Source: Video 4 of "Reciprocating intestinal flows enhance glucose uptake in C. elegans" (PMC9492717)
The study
The authors compare wild-type worms (N2) with three defecation-defective mutants (unc-16, egl-8, exp-1). They film the movement of gut contents during the defecation motor program, a periodic set of muscle contractions, and separately measure uptake of fluorescent glucose by intestinal cells.

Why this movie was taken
It is one of four videos of intestinal flow. The caption names no strain; from the order of strains in the paper it is probably exp-1(sa6), a mutant defective in contractions of the anus muscles, but this is unsure. One live L4 or young adult worm is in buffer with bacteria and 1.0 µm fluorescent particles, which appear white both inside and outside the worm. Single panel, DIC microscopy with a high-speed camera, 20x objective. Recorded at 60 frames per second for about 45 s; the playback speed of this file is not stated and no clock is visible in the frames supplied. The text "Defecation" is printed on at least the last frame. Scale bar probably 100 µm, as in the matching figure.

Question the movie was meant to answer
Do the particles inside the intestine move during the recording and, if so, where, in which direction, how far and how fast, and do any leave the body?

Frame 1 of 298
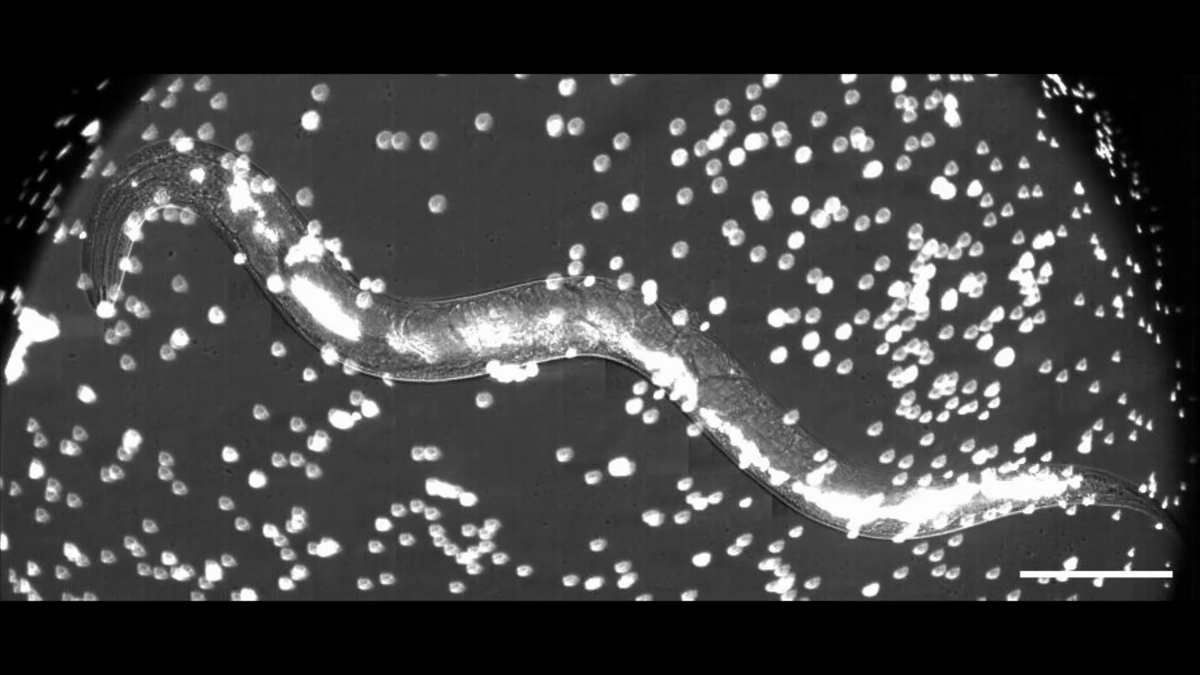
The worm's gut is a single tube that is filled at the head and emptied at the tail. The pharynx pumps in bacteria and particles, and 20 epithelial cells enclose the intestinal lumen. Most of this tube has no muscle of its own, so its contents are moved by pharyngeal pumping and by the defecation motor program. In wild type, calcium oscillations in the intestinal cells start this program about every 45–50 s: posterior body muscles contract, then anterior ones, then the enteric muscles open the anus and expel material. AVL and DVB neurons trigger that last step with GABA, which in these muscles excites through the EXP-1 channel. If this is exp-1, the body contractions should still squeeze the contents while expulsion usually fails. The 45 s recording spans roughly one cycle, and the particles will trace any flow.

Here the worm has already fed. Its head is probably the blunter, curved end, where the pharynx holds few particles, and its tail the whip-like end. Particles lie in separate masses in the anterior intestine, more diffusely at mid-body, and in a nearly continuous packed column through the posterior lumen to near the anus. That load suggests retention, but a wild-type worm late in its cycle could look similar. Particles stuck to the cuticle can overlie the gut, and one frame cannot show contraction or flow.

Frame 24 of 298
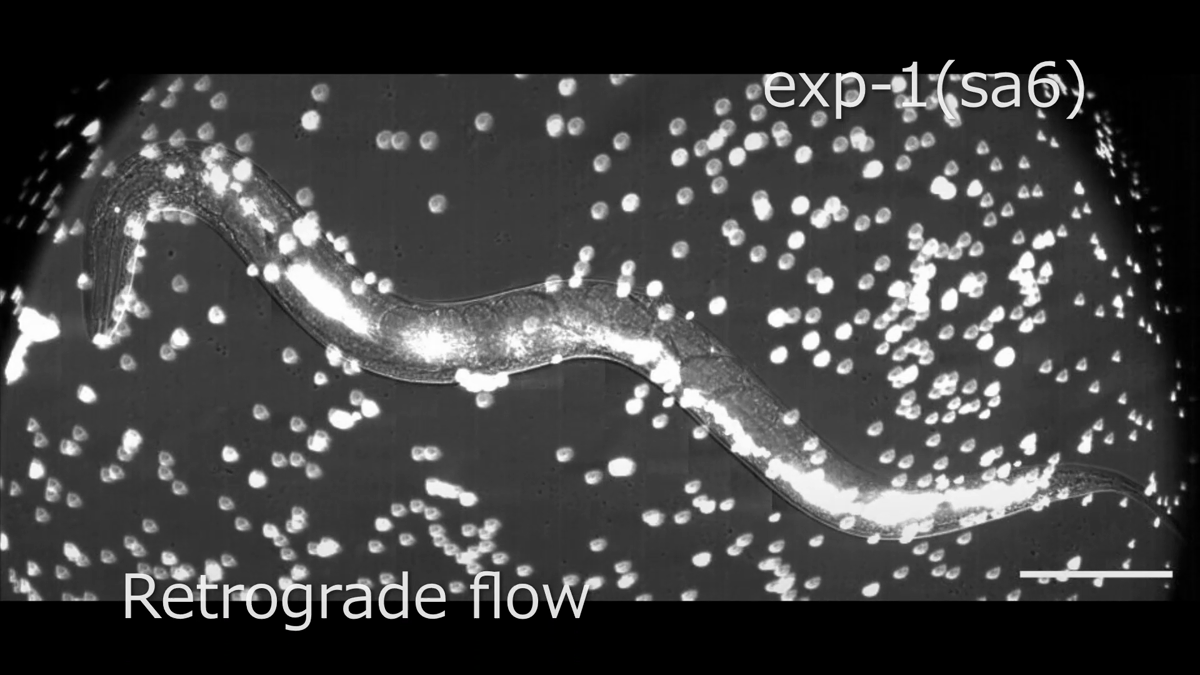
The mid-body gut contents are moving headward inside the intestine, the reverse of their route to the anus, and the on-screen label calls this retrograde flow. The label also settles the strain as *exp-1(sa6)*. The whole worm creeps head-first, carrying particles stuck to its cuticle about 20 µm, but the loose mid-body mass travels about 40 µm, so roughly half its shift is true luminal flow. Early on it mostly rides with the body; the flow becomes clear only in the last third of the interval. The anterior mass lengthens tailward, so the two draw closer and the sparse gap between them narrows.

Fluid probably moves down a pressure gradient from the posterior gut, perhaps raised by body-wall contraction against a closed anus. Bending during the creep could also squeeze the lumen, and no distinct posterior contraction is evident. The packed posterior column advances roughly with the body, and no particles visibly leave the anus.

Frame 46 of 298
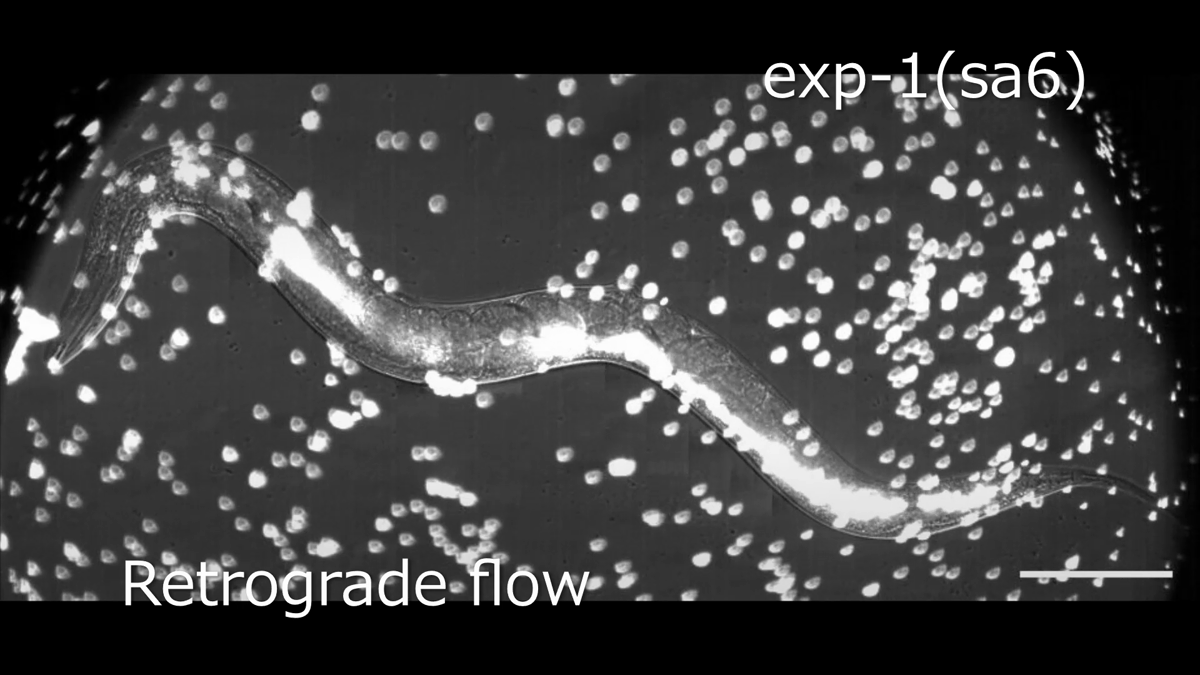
Retrograde flow has carried the loose mid-body contents into the anterior intestine, where they have joined the anterior mass. The loose mass travels roughly 60 µm before the two fuse, about two-thirds through the interval, while cuticle-bound particles move only about 20 µm. Around 40 µm is therefore flow within the lumen. The front of the anterior mass largely rides with the body and new material packs in behind it, so resistance to flow probably rises toward the pharynx.

Posterior contents now join the flow: the leading end of the packed column moves headward about twice as far as the body and refills the mid-body lumen. Near the tail, the column thins and a gap opens, consistent with headward displacement. No expulsion is visible. The transport is sustained rather than one sudden jolt, so a persistent pressure gradient seems likelier than a single brief squeeze. Locomotory bending or slow body-wall contraction could supply it, but neither is demonstrated.

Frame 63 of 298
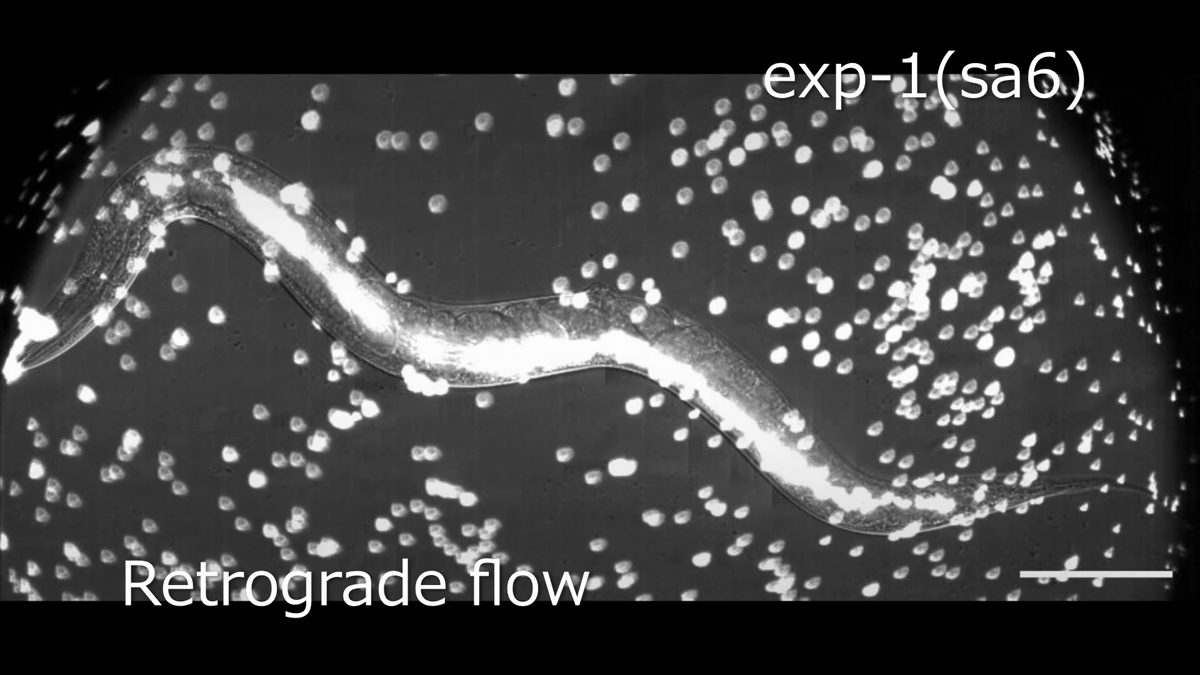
Retrograde flow is now shifting the retained load from the posterior gut into the anterior intestine, leaving an almost continuous column from behind the pharynx to near the tail. The contents travel partly as separate slugs: the leading material leaves the mid-body mass, breaks into smaller groups and merges with the anterior mass near the end. Its front advances roughly 110 µm, against about 15–20 µm for cuticle-bound particles, so most of this is true luminal flow. Meanwhile the posterior column thins and its rear end draws headward. No particles visibly leave the anus.

The front of the anterior mass now moves about twice as far as the body, so the resistance I inferred there slows flow rather than stopping it. Pressure from the posterior gut remains a plausible driver, but no discrete contraction is visible, and bending during forward creep could contribute. This backflow probably re-exposes retained food to anterior absorptive cells, although uptake is not measured here.

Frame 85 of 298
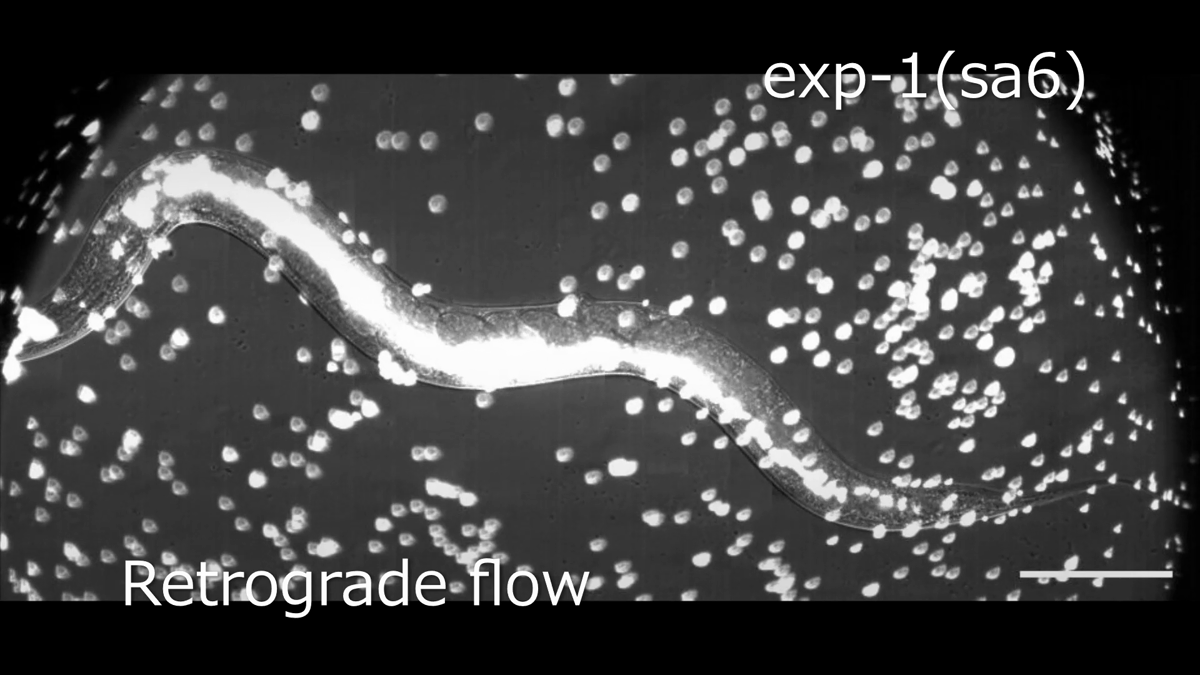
Retrograde flow is now packing the retained load against the front of the intestine, where the lumen appears to distend. The leading edge advances about 45 µm headward, against roughly 15–20 µm for cuticle-bound particles, then slows late in the interval at what is probably the pharyngeal–intestinal junction, about a pharynx length behind the nose. Material keeps arriving behind it, so the anterior and mid-body columns become thicker and more continuous. The pharyngeal–intestinal valve probably blocks further backflow, turning incoming volume into expansion of the compliant lumen.

The posterior intestine empties in step: its packed column breaks into a narrow, grainy trail, with only scattered particles toward the tail. No particles visibly leave the anus, so headward redistribution, rather than defecation, best explains this emptying. The pressure source remains unresolved, because the body creeps and bends without an obvious posterior contraction, although a slow squeeze could be hidden in that movement.

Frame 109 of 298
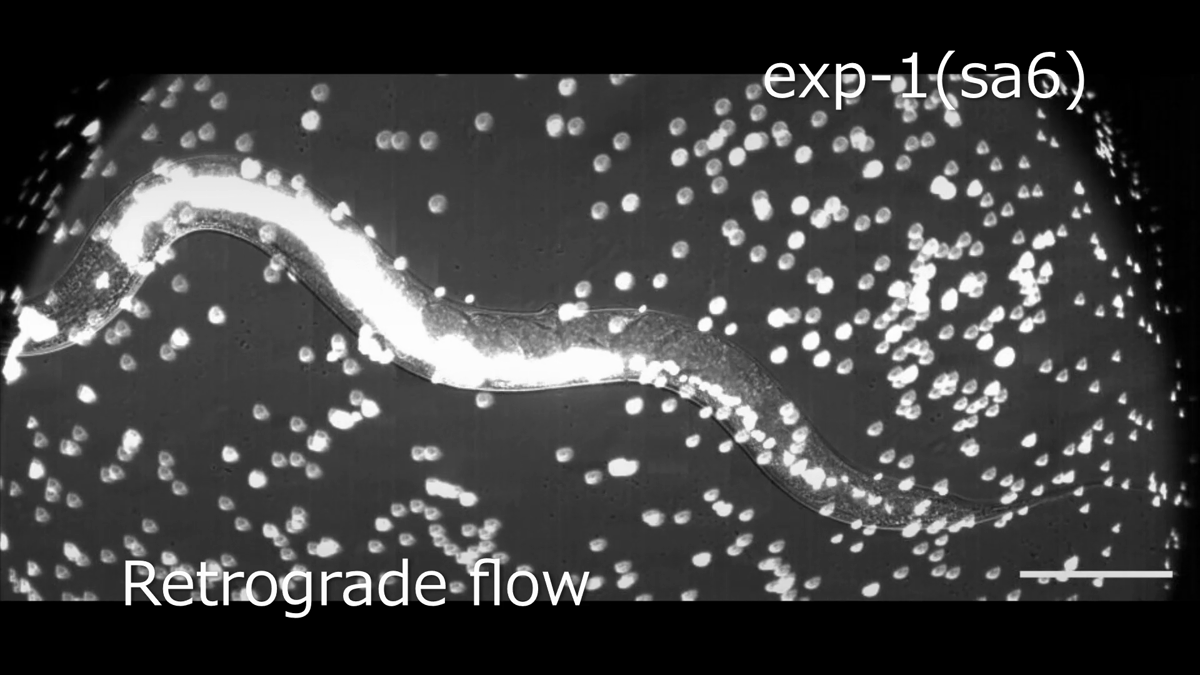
Retrograde flow is now draining the mid-body as well, concentrating the retained load in the anterior intestine, but the flow is weakening. The anterior column widens while the mid-body column thins. A notch in the column's outline also slides headward by tens of micrometres, faster than the body creeps, as expected if material is passing through. Contents streaming through the mid-body slow to less than half their speed at the start of the interval. The rear of the dense column withdraws to mid-body, leaving a sparse trail of particles, some perhaps outside on the cuticle. None visibly leaves the anus.

The front no longer gains on the body: it shifts about 20 µm, as do cuticle-bound particles, and stays level with landmarks in the pharynx. Incoming food instead merges with the clump already held there and spreads across the gut, so the edge becomes abrupt. This supports a pharyngeal–intestinal valve at this point.

The anterior lumen therefore seems to act as a compliant reservoir behind a closed valve, taking up volume by widening. The flow fades smoothly without recoil, as expected if the driving pressure is falling or the filling reservoir is pushing back; a slow squeeze or bending could still supply that pressure.

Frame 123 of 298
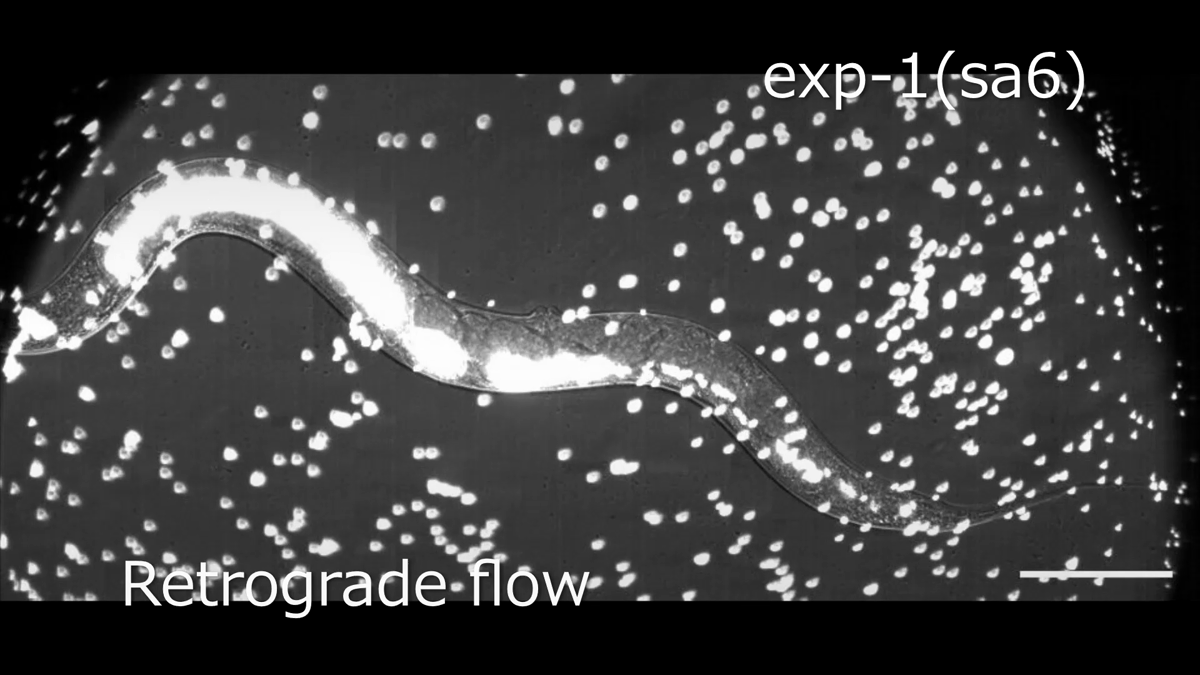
Retrograde flow continues, but the supply behind it is running out, and the single column of retained food breaks into segments. A constriction first appears within the mid-body contents. By about the middle of the interval, a second gap separates the main anterior mass from a short slug that sits ahead of a longer mid-body slug. Both slugs then shift roughly 10–15 µm headward, while the probable vulva moves only a few micrometres, so the contents are still moving within the lumen, though more slowly than before.

The gut lacks muscle here, so these gaps need not mean peristalsis. More likely, fluid drains headward faster than the posterior gut refills the lumen, and the slack tube collapses where the adjacent gonad or body bend presses on it. Local squeezing by body-wall muscle remains possible.

The anterior mass thickens slightly and its front edges forward about 10 µm, consistent with filling behind a closed pharyngeal valve. The posterior intestine retains only scattered clumps, and no particles visibly leave the anus.

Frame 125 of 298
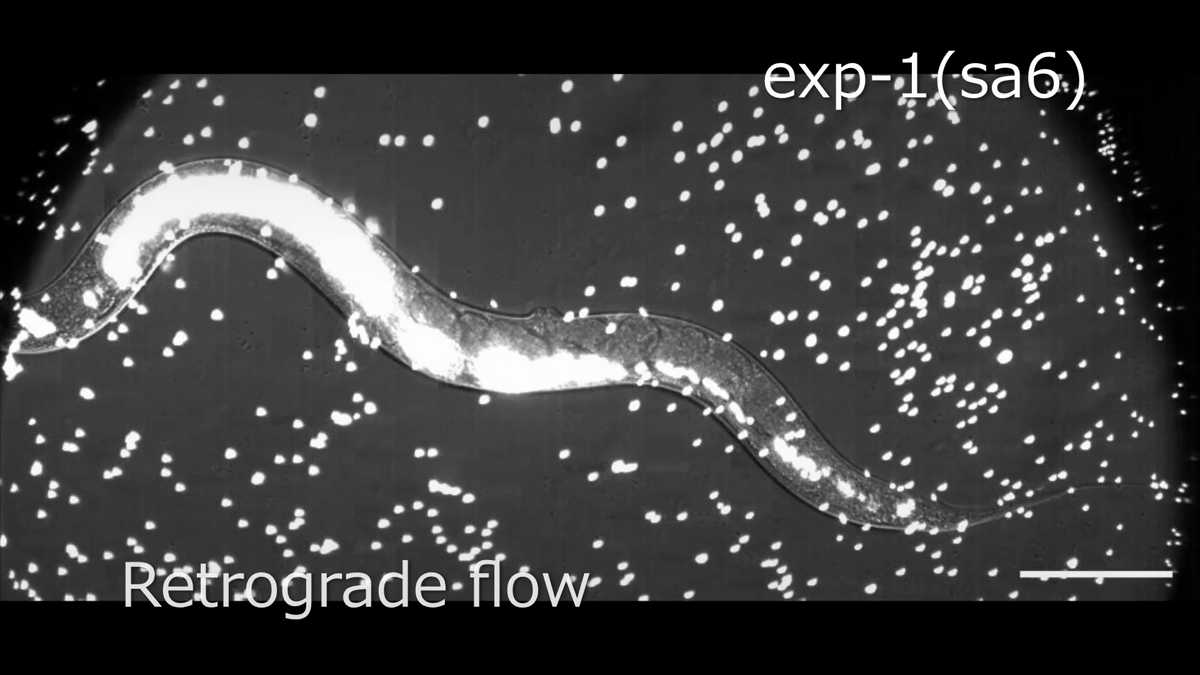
Retrograde flow continues through the mid-body, slowly, over this very short interval. The mid-body slug's leading end lies about 5–10 µm further headward, and the posterior particle trail creeps the same way, each faster than the body, which hardly moves relative to the vulva. The two gaps in the column narrow or become bridged, as expected if this flow is refilling the constrictions. The focal plane shifts at the same time, sharpening and shrinking the particles outside the worm, so some of the closure may be material at another depth coming into view.

My earlier idea of a collapsed lumen therefore now looks too strong: the gaps were probably narrow, still-connected stretches of gut, perhaps partly hidden by focus. The front of the anterior mass stays behind the pharynx, so incoming food still meets a probably closed valve. Scattered clumps remain in the posterior intestine, with no visible contraction there and no particles seen leaving the anus. Nothing here suggests that expulsion has begun or that the flow has reversed.

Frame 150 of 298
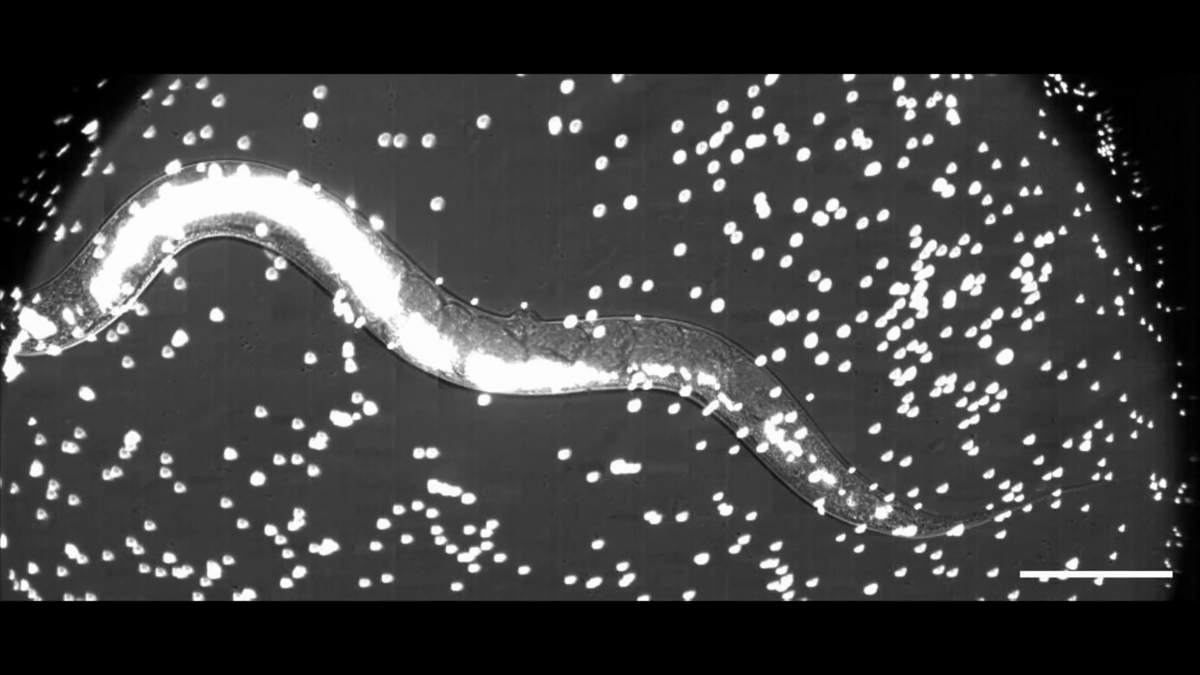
Retrograde flow dies out early in this interval, and the anterior intestine then holds the retained load rather than filling further. Contents in the mid-body and posterior trail keep moving headward for the first few frames, then come to rest by about mid-interval. Late on, they begin to creep tailward by a few micrometres, while the worm itself creeps headward and carries the vulva about 14 µm. The front of the anterior mass advances by a similar amount, so its shift is body movement. The on-screen retrograde label fades out.

Pressure along the gut has probably evened out, with the pharyngeal valve closed at the front and no expulsion behind. The faint tailward creep could be the filled anterior lumen starting to push back, although it is too small to separate from slack in the gut as the body slides forward.

The gaps around the mid-body slug blur over and then sharpen as focus shifts, supporting narrow stretches partly hidden by focus. Posterior particles look more scattered, but focus may explain this too. No posterior contraction or loss of particles through the anus is evident.

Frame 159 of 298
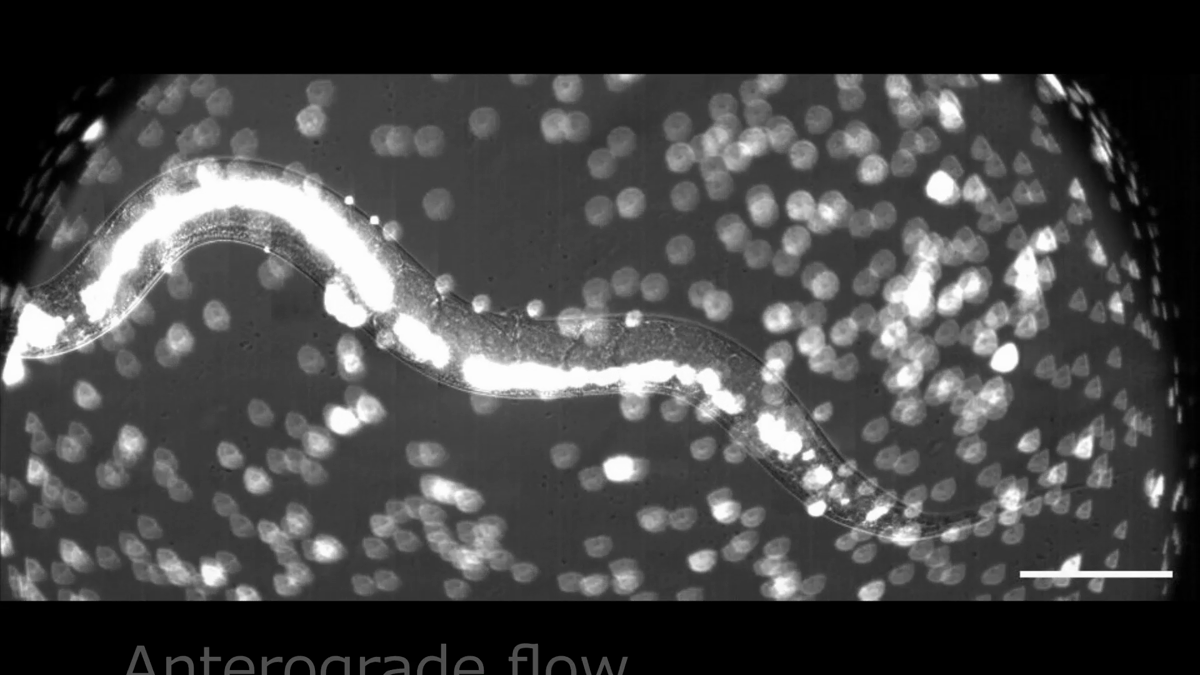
The gut is probably at the turning point from headward to tailward flow: the label now announces anterograde flow, but the contents have hardly shifted yet. The anterior column looks up to a third narrower, while the sparse trail behind the mid-body slug becomes a nearly continuous column reaching about 80 µm further tailward. Together, these changes would fit food draining out of the distended anterior lumen. However, focus shifts strongly at the same time, swelling particles outside the worm, so blur could join the trail and a new optical plane could narrow the column.

Landmarks argue for caution. The front of the anterior mass does not retreat from the pharynx, the leading end of the mid-body slug stays put, and the posterior clumps keep their places.

If reversal is starting, falling posterior pressure could let the stretched anterior gut recoil, or anterior body-wall muscles could squeeze it; neither is visible. No particles are seen leaving the anus.

